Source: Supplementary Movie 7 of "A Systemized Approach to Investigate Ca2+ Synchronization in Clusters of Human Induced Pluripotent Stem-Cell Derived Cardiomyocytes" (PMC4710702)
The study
The authors make cardiomyocytes from human induced pluripotent stem cells (reprogrammed skin fibroblasts) through embryoid bodies, and compare maturation inside embryoid bodies with maturation in culture on a plate over 4 weeks, using calcium imaging as the main readout.

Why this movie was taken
It follows cells after plating. Embryoid bodies 3 weeks old were gently broken up with trypsin and cell dissociation buffer, a method meant to keep small clusters, and seeded on gelatin-coated glass in RPMI-ITS medium. A companion movie shows 0-week embryoid bodies. Single brightfield panel, no fluorescent marker, 10x objective, microscope inside the incubator. One frame every 20 min for about 48 h; the printed clock is in minutes (0 to 2860). The field is about 0.65 mm2; there is no scale bar.

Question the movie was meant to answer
How do the cells and clusters behave during the first 48 h after plating, in number, attachment, shape, position and division?

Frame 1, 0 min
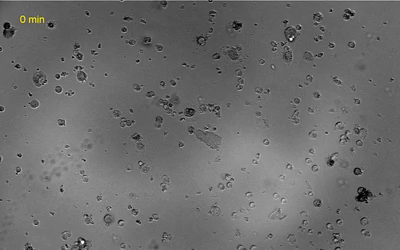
These are cells from human iPSC-derived embryoid bodies, a mixed population in which cardiomyocytes sit among fibroblast-like and other non-muscle cells that brightfield alone cannot tell apart. Inside the embryoid body, cadherin junctions and matrix hold the cells together; trypsin and dissociation buffer cut or weaken those links and strip some surface adhesion proteins. To recover, a cell must restore its integrins, grip the gelatin, and use actin polymerisation and myosin tension to flatten. RPMI-ITS supplies insulin, transferrin and selenium, so the cells probably depend largely on the gelatin and on matrix they secrete themselves. The experiment asks which cells attach, spread, move, regroup or divide over 48 h.

At the start most cells are still rounded, the shape cortical tension imposes when adhesions are few. They lie scattered as singles, pairs and small clusters, so dissociation went further than clusters alone. A few pale, ghost-like ones lie out of focus and may still be floating down; the darker, soft-edged smudges are more likely dirt in the optical path than cells. Small particles between them are probably fragments of cells broken during dissociation, and the dense, dark clumps may hold dying cells. Two flat, granular bodies, one near the centre, could be cells already spreading or torn scraps of tissue; later growth or movement would decide.

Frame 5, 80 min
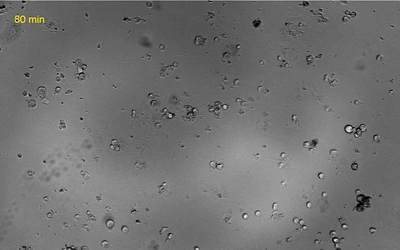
The first cells are gripping the gelatin and flattening, while most of the population stays round. The fastest do so within 20 to 40 min: a dark, rounded cell near the dense clump becomes a speckled patch by 20 min, then a thin, pale disc by 80 min. Another dark cell in the upper left corner has become a broad, flat patch by 40 min, and large bodies near the upper edge flatten similarly. Such a nearly even disc suggests integrins engaging around the whole base while branched actin pushes the edge outward, before the cell chooses a direction. These early spreaders may be fibroblast-like: in rat heart cultures fibroblasts attach later than cardiomyocytes but spread faster once attached (PMC4632504). Brightfield cannot settle it.

Many round cells change position between frames, so they are probably loosely held or drifting. Fewer distinct bodies remain, through flattening, departure or both; this need not mean death. The dense clump stays put without spreading.

The large flat body near the centre vanished within 20 min, so it was probably a loose scrap. The other, lower one remains and has grown ragged projections, more like a spreading cell.

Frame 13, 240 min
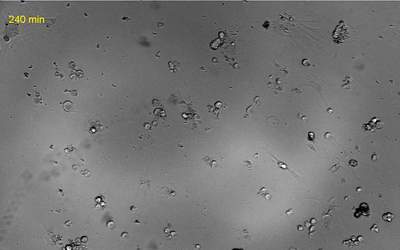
The attached cells are moving from simple flattening to polarised shapes, while many others stay round. The pale disc beside the dense clump loses its even outline by about 140 to 160 min, then becomes a narrow, ragged body with thin extensions, which supports the idea that it spread before choosing a direction. Near the centre-right, a cell puts out long opposing processes from about 160 min and is a clear spindle by 240 min. Its bright middle shows as two small, round bodies at 160 and 220 min, so round cells are probably riding on it. The patch near the upper edge now carries a fan of fine lines, probably actin bundles or ridges under myosin tension. These shapes suit fibroblast-like cells but do not identify them.

At the upper edge, several separate pieces gather into one rough aggregate between 100 and 140 min; it then tightens and shifts position by 240 min, consistent with renewed cadherin adhesion and cortical contraction. The dense clump rearranges without spreading. I see no clear division.

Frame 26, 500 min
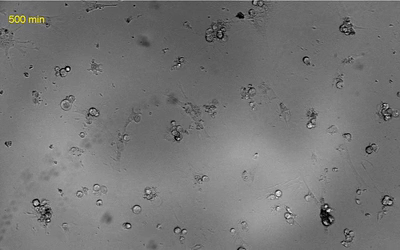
The spread cells are now crawling, and contact with them seems to gather loosely held neighbours. The centre-right spindle travels toward the dense clump, trailing a very long rear process, as expected when myosin pulls the body forward faster than rear adhesions release. Its two round bodies move with it; they were already there when it first elongated, so they are passengers and not a new division. It meets the clump around 460 min. The clump, which had mostly pivoted, then shifts toward it and ends as one mass with a taut process, probably hauled by traction rather than crawling. A second cluster, with ragged processes, moves in from the lower edge at left by about 440 to 460 min.

Slower cells also attach: the dark rounded cell at centre-right becomes ragged by 360 min and joins bright round cells, while a round neighbour flattens by 420 min. Near the upper left, a star-shaped cell emerges beside a cluster. The upper-edge fan collapses between 300 and 320 min, leaving a body with a smooth, inward-curved edge, as when tension pulls a free border between two anchors, and a few short pieces stranded on the glass. Many cells remain round, and I see no clear division.

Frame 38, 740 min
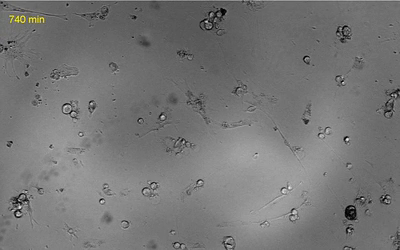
Slow attachers are now joining the migratory population, and traction is moving whole clusters. Beside the lower-left cluster, a round cell ruffles by 580 min, becomes a spindle by 620 min and three-pointed by 660 min, then shortens to a small triangle by 700 min. This cycle suggests competing protrusions, followed by adhesion release and myosin-driven retraction. At 720 min it is stretched again, now joined to the cluster by a thick process, and by 740 min it is no longer separate, so the cluster has probably reeled it in. The cluster itself extends a process leftward, travels that way by 620 min and is back by 700 min. Flattened cells pulling from different sides probably tow its round members, held together by cell-cell adhesion.

The dense clump leaves the field after 540 min; a smoother, compact body enters by 700 min, probably the same clump after contraction. More cells are long and bipolar, some still carrying round neighbours, but many remain round. I see no clear division.

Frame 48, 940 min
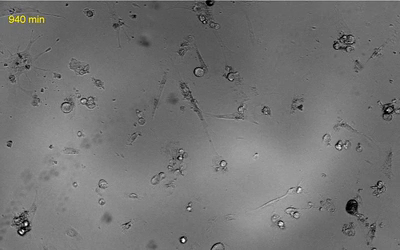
The attached cells keep switching between elongation and retraction, so polarity is still unstable. The ragged cell at the centre gives the clearest elongation: it straightens by 880 min and by 940 min has a thin process reaching toward a small cell that travelled up from below. Sustained actin protrusion at opposite ends, with myosin tension between them, would produce this shape. The long spindle at centre-right does the reverse. It vanishes between 840 and 860 min, while a small ragged body appears near its upper end, probably the same cell recoiling after its far adhesions released.

Clusters both lose and gain members. Two closely joined round cells leave the upper-edge aggregate together by about 780 min and stay stacked until 860 min; at 880 min a short spindle projects from beside the remaining large round cell, so one of the pair has probably flattened and now carries the other. At centre-right, round cells gather, and a ragged neighbour probably becomes the spindle seen by 940 min.

The lower-left cluster again moves out and back, supporting opposed traction, while the dense body stays compact. Many cells remain round, and I see no clear division.

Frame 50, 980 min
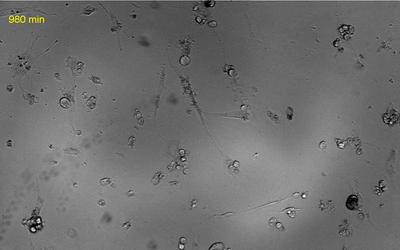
The attached cells are pulling hard on each other and their neighbours, so contacts now move cells as much as crawling does. Near the upper centre, the spindle carrying a large round cell stays stretched until 960 min, then collapses by 980 min, and its passenger ends up beside a ragged neighbour. A jump after a steady phase fits sudden adhesion release and myosin-driven recoil. The centre-right spindle likewise shortens into the adjacent round group, leaving a thin tail.

Other cells extend. The lower spindle lengthens steadily toward a flat patch, which could be its own leading tip or another cell. Beside the large round cell at left, a fine process appears after 960 min, reaching a small round cell. A slow attacher below puts out short prongs. The lower-left cluster shifts sideways as its upward process narrows, probably under tension.

At the lower edge, one bright round body gives way to two smaller adjacent ones at 980 min. This is probably not a division: two bodies were already side by side there at 900 min, so one cell most likely lay on top of the other and has slid off again.

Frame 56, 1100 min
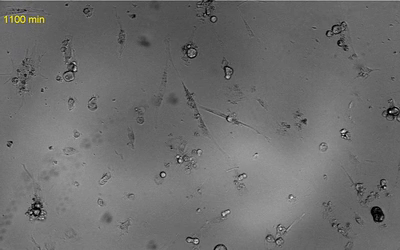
The attached cells are storing tension by stretching between distant anchors, then losing an anchor and snapping back. At left, a cell lengthens as the large round cell at its lower end moves down, most clearly from 1040 to 1080 min; by 1100 min it has sprung back upward, round cell included. Near the upper centre, the ragged cell and its round partner do the same over the same interval. The lower spindle holds its stretch until 1060 min, then collapses by 1080 min toward the former flat patch, leaving a round cell behind. Its anchor was therefore probably at that end, making the patch more likely its own tip. Slow stretch and fast recoil suit myosin tension outlasting weak adhesions.

Extension also continues: the thin cell that branches away beside the granular central spindle gains a second, opposite process and is bipolar by 1060 min. At centre-right, ragged cells leave the round group, reach the dense body by 1040 min and send out a thin process; the body then shifts away, perhaps pushed or towed.

The round bodies at the lower edge stay in contact and keep changing their arrangement, as adhering cells would.

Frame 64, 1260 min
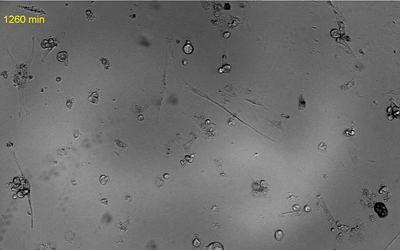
The attached cells are polarising, pulling and snapping back in longer cycles, and some are dropping their passengers. The granular central spindle moves steadily down and away from its upper anchor until 1220 min, then by 1240 min collapses into a compact, ragged body with round cells on it. That again fits adhesion release followed by myosin-driven recoil, and it probably gathered the small cells near its leading end. Its bipolar neighbour instead draws out into a thin, straight strand, leaving a round body beside its middle. That body was therefore probably a passenger, not its nucleus-bearing bulge.

The lower-left cluster gains a downward process by about 1140 min and becomes slung between two opposed processes as it shifts upward, which supports towing by flattened cells. The many-spiked cell at upper left withdraws most spikes, keeping a few long ones, as expected when protrusions compete.

The pair at the lower edge now appears as one round body, as it did before 980 min, so its cells are probably stacked again. Some round cells still have not spread after 21 h.

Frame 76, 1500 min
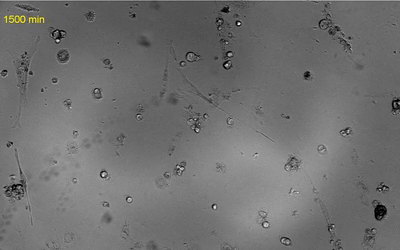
The attached cells keep linking, stretching and letting go, and contacts now transmit force between groups. The ragged body carrying round cells extends toward the elongated cell at lower right from about 1340 min, reaches its tip by 1380 min, then moves up and away by 1460 min with a thin strand between them. This strand is probably a drawn-out process or a retraction fibre held by new adhesion.

In the centre, a cell bridges two small groups until 1400 min, releases its lower end by 1420 min and is reeled into the upper group. The spindle below holds its stretch until 1480 min, then collapses by 1500 min, drawing two round cells together, again fitting myosin-driven recoil. The long strand bends where a neighbour meets it and thins beyond that point; the round body near it stays behind, supporting a passenger rather than a nucleus.

At upper left, the spiked cell settles into a broad, long bipolar shape, the steadiest spreading here. Many cells remain round at 25 h, and I see no clear division.

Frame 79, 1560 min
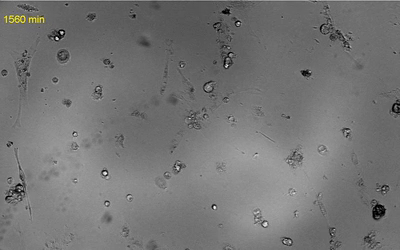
The attached cells are still losing their stretched connections, and several fall back to compact shapes. The long central strand holds until 1520 min, then its middle is gone by 1540 min. Its upper part shortens into a small spindle, while a small round body appears near the place where a neighbour crossed it. That fits release or breakage under myosin tension. The needle-like far end does not move at all, so it may be a stranded remnant, or never part of the cell.

The large round cell and its ragged partner travel down toward this region, quickly at first and then more slowly, leaving their small neighbour behind. Crawling or towing by the ragged partner is likelier than drift.

At lower right, the strand to the ragged body fades as the elongated cell's tip draws back, supporting a retraction fibre. A small, armed cell nearby rounds up by 1520 min, showing that weak spreading remains reversible. The broad upper-left cell holds its shape, and I see no clear division.

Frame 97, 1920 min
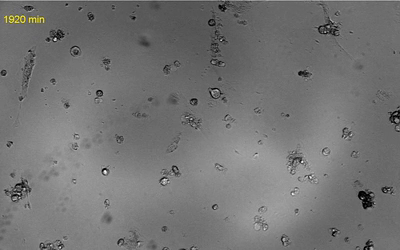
More cells are pulling back than holding a stretch, so contraction is outrunning adhesion. The long spindle beside the lower-left cluster shortens from about 1620 min and is drawn into the cluster by 1740 to 1760 min. In the centre, one spindle lengthens toward the granular group, then rounds up between 1760 and 1780 min; its neighbour holds until about 1880 min and is replaced by two compact bodies by 1900 min. A pale flat cell below also rounds without dividing. Even the broad upper-left cell narrows, leaving a fine tail. Adhesion release with myosin tension fits best, though stress could contribute.

Contacts are rearranging too. At lower right, the elongated cell leaves its place between 1700 and 1720 min, and a similar granular spindle now hangs from the ragged body with a few round cells beyond its tip. It has probably recoiled upward along their old link, bringing cells from the chain at its lower end. The dense body opens into separate lobes by about 1760 min, so it was a compacted cluster; weaker cohesion or a pull from the flattened cell beside it could explain this.

The needle vanishes by 1680 min, consistent with a loosened remnant. Beside the new spindle, one smooth round cell at 1720 min is two equal, touching bodies at 1740 min. This is the best candidate for a division, but it already looked two-lobed at 1620 to 1680 min and neither half spreads, so two stuck cells or a breaking cell remain possible.

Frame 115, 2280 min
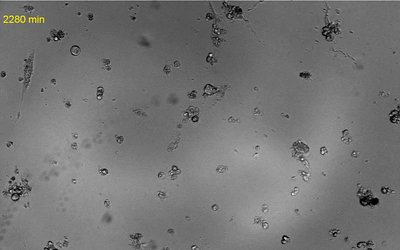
The system now shows collective motion: at lower right, the ragged body gathers into a rounded hub while its attached arm of cells sweeps almost a full turn around it, about 310 degrees between 1960 and 2280 min, always in the same sense. The arm passes from below, up and over the hub, then back beneath it. The hub turns too: from 2120 to 2280 min its own texture rotates by about 140 degrees, as much as the arm does. Hub and arm therefore move as one tethered body, probably driven by traction of its crawling cells, and such persistence argues against drift. Small epithelial clusters also keep one sense of rotation (PMC9943890). A smooth round cell becomes small and lobed at 2020 to 2040 min as the arm comes near, and stays so; contact or blebbing could explain it.

At upper right, the taut process separates from its cluster by about 1980 to 2000 min and goes wavy by 2040 min, so it has lost tension and is probably a remnant. An aggregate with long, thin processes enters at the upper edge, while the broad upper-left cell narrows further but stays anchored. Many cells remain round at 38 h, and I see no clear division.

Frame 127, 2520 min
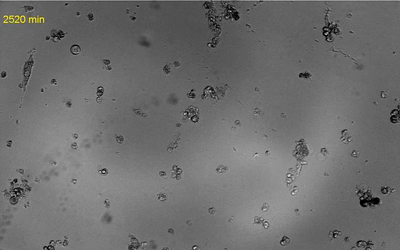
The system is drawing together, and some cells look damaged. At the upper edge, a process from the column reaches the ragged cell below it at about 2400 to 2420 min, the whole column shortens upward, and the gap is closed by 2460 to 2480 min, as expected if myosin contracts along a new contact. A bridge of small cells also links column and aggregate. The aggregate's long processes do not simply retract: they bead and break by about 2320 min, and the pieces stay on the glass. Stranded retraction fibres would look like this, as would dying cells, which can form beaded strings (shown in monocytes, PMC4490561).

The rotating arm stops. It swings slightly back by about 2360 min, then stays beneath the hub, its tip beside a round pair. The hub lengthens along the same axis, so the arm has probably found a firmer anchor.

The lobed cell beside the hub turns pale and gains a faint, clear bulge, and the hub itself bears another, which favours membrane blebbing, possibly early death. Near the centre, the large round cell loses its outline and becomes a low arch by 2400 min. The upper-left cell shortens as its lower tail breaks up, leaving a small piece behind, so even this steady spreader is losing adhesion. I see no clear division at 42 h.

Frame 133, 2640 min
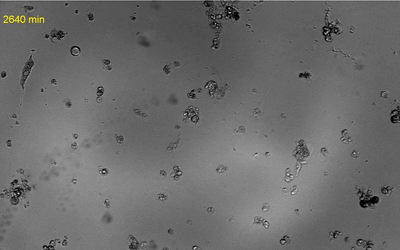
The system is now mostly making small, local rearrangements, with little new spreading. The large round cell near the centre, a low arch at 2540 min, becomes a taller body by 2560 min, and a small round cell separates from it at the same step. That small cell reaches the gap beside the neighbouring pair by about 2600 min and then stays there. A weakened junction while the larger body contracts would explain this, although the cell could also have been pulled across by an unseen process. A nearby small cell shifts abruptly beside its partner over the same step, then holds still.

The hub's arm draws together and leaves a small body near the round pair, so its contacts are still breaking even though rotation has stopped. The lobed cell's bulge becomes faint, which leaves blebbing or early death unresolved. The upper-left cell becomes shorter, smoother and more compact between thin, partly broken tails; a small body at its lower end comes free by about 2600 min and moves off along the line of the former tail. Retraction between remaining anchors fits. Many cells remain round at 44 h, and I see no clear division.

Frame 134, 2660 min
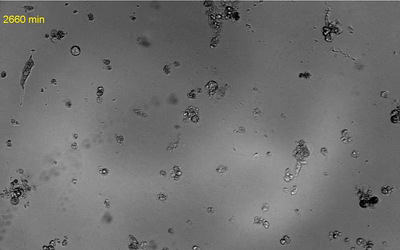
The system is almost still over these 20 min: most single cells, the hub with its arm, the separated round cell and the upper-left cell all keep their places and shapes. Either existing adhesions balance contractile tension for the moment or the cells have become less active; one interval cannot tell.

The clearest change is in the column below the upper-edge aggregate, where the lobed lowest part becomes a smoother, tilted oval. Its cells are probably pulling together as cortical myosin contracts and cell-cell contacts widen, though a simple turn of the group could look similar. At left, the small body shed by the upper-left cell keeps travelling along the line of the old tail, by about 12 µm, and now lies beside a stranded piece of that tail. Such steady movement suits a loose body drifting or crawling better than a sudden contraction.

The round cells still show no spreading, and I see no division.

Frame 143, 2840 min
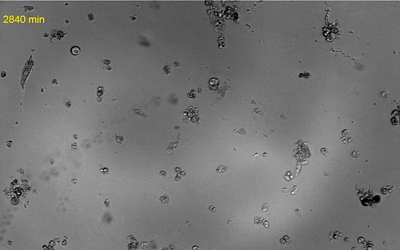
The attached structures are mostly holding still, while contraction and rearrangement continue inside a few groups. The two dark, rounded lobes of the compact cluster near the right edge press together early, by about 2720 to 2760 min, and then stay as one flatter mass. Renewed cohesion under cortical tension would explain this, but dying cells collapsing could look similar. The column below the upper-edge aggregate straightens and narrows by about 2700 min, ending in a small lobed tip. That supports a turning, rearranging group more than steady compaction of the tilted oval. The round cells at the end of the hub's arm draw into a tighter ball by 2700 min.

Near the upper centre, the large round cell becomes more compact beside its ragged partner, which by the end trails a fine process, so some protrusion or retraction persists. The small group below opens into distinct lobes, suggesting looser contacts. The hub and the upper-left cell barely change over these 3 h. Firm anchors would hold them so, but so would falling contractility or death.

At 47 h many cells remain round, probably poorly attached or non-viable, and I see no clear division.

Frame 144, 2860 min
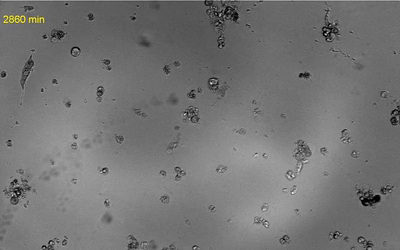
The attached cells end the movie almost motionless: the upper-left cell, the upper-edge column and the dense cluster keep their places and shapes over these 20 min. The clearest movement is at the hub, where the arm's lower end and the round body beside it shift slightly together, by about 6 µm and in the same sense, while nearby single cells stay put; a few loose bodies at upper left also shift. That suggests the arm and round body touch or share an anchor, and that the arm still carries some tension.

Over 48 h, a minority of cells attached, polarised and crawled, but most of that spreading proved reversible, probably because myosin tension outlasted weak adhesions. Clusters moved, probably through traction from cells attached to them, and they fused, opened and lost members. Motion faded steadily from about 15 h, and beaded processes and clear bulges appeared late, so stress or death is as likely as stable anchoring. Many cells never spread, and brightfield cannot say whether they are alive or which are cardiomyocytes. I saw no proven division; one round cell that became a pair is the best candidate, and neither half spread. This movie gives no evidence of growth in cell number.

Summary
After dissociation, cells must rebuild adhesions to gelatin, spread by actin protrusion and hold that shape against their own myosin tension. At 0 min most were round singles, pairs or small clusters. The fastest flattened within 20 to 80 min, and spindles appeared by 240 min. By 500 to 740 min a minority were long, crawling and carrying round neighbours, and attached cells probably towed whole clusters. From about 840 to 1560 min, stretched cells repeatedly recoiled, as expected when adhesions fail under tension. Retraction then dominated: by 1920 min several spindles had rounded or joined clusters. At lower right, a hub and its arm of cells turned together between about 1960 and 2280 min, then stopped. Upper-edge groups came together by 2480 min, while long processes beaded and broke in place. The share of the image changing strongly between frames fell from about 6% in the first 15 h to 3% by 30 h and 0.5% at the end. Firm anchoring, falling contractility, stress or death would all give such stillness, and brightfield cannot separate them.

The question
The movie answers this partly. Attachment, shape and position are clear: round cells at 0 min, many spindles at 740 min, fewer but long ones at 1500 min, and mostly compact cells and groups at 2520 and 2860 min. Clusters moved, fused, opened and lost members, but did not flatten into a continuous layer. Number is only roughly answered: distinct bodies fell from about 130 in the first 40 min to 90 by 240 min and 70 to 80 from 1000 min, through spreading, departure, aggregation or loss, and cells within clusters cannot be counted. I saw no proven division. The pair at 980 min had been two bodies at 900 min. A round cell that became two equal bodies at 1740 min resembles the rounding and splitting in Movie 8 (0-week cells), but it looked two-lobed before and, unlike there, neither half respread. The supplement calls Movie 8 the study's only recorded division. Cell identity, viability and embryoid body age remain unknown.

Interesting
Spreading peaked, then reversed (740 to 2520 min). In the companion 0-week movie motion also fades, but later, and more cells are still spread at the end; that is one field each. Weak matrix support, stress or death could explain it. I am confident of the reversal, but not of its cause. Comparing gelatin with fibronectin or laminin, adding a viability dye, and partly inhibiting myosin with blebbistatin would separate these.

An arm of cells swept about 310 degrees, in one sense, over about 5 h (1960 to 2280 min), and the hub turned with it, by about 140 degrees in the last 160 min. The whole group therefore rotates as one body. Whether cells in the arm, in the hub or in both drive it is open, and this is a single case. Cutting the junction by laser, blocking cadherins, or mapping traction forces would show what drives it.

Spindles carried round cells over long distances, from about 160 min and often until 1500 min. Fibroblast-like cells may gather poorly spreading cardiomyocytes into groups; the carrying is fairly clear, the identities are a guess. A live cardiomyocyte reporter, with troponin T and vimentin staining afterwards, would test this, as would removing the non-muscle cells.

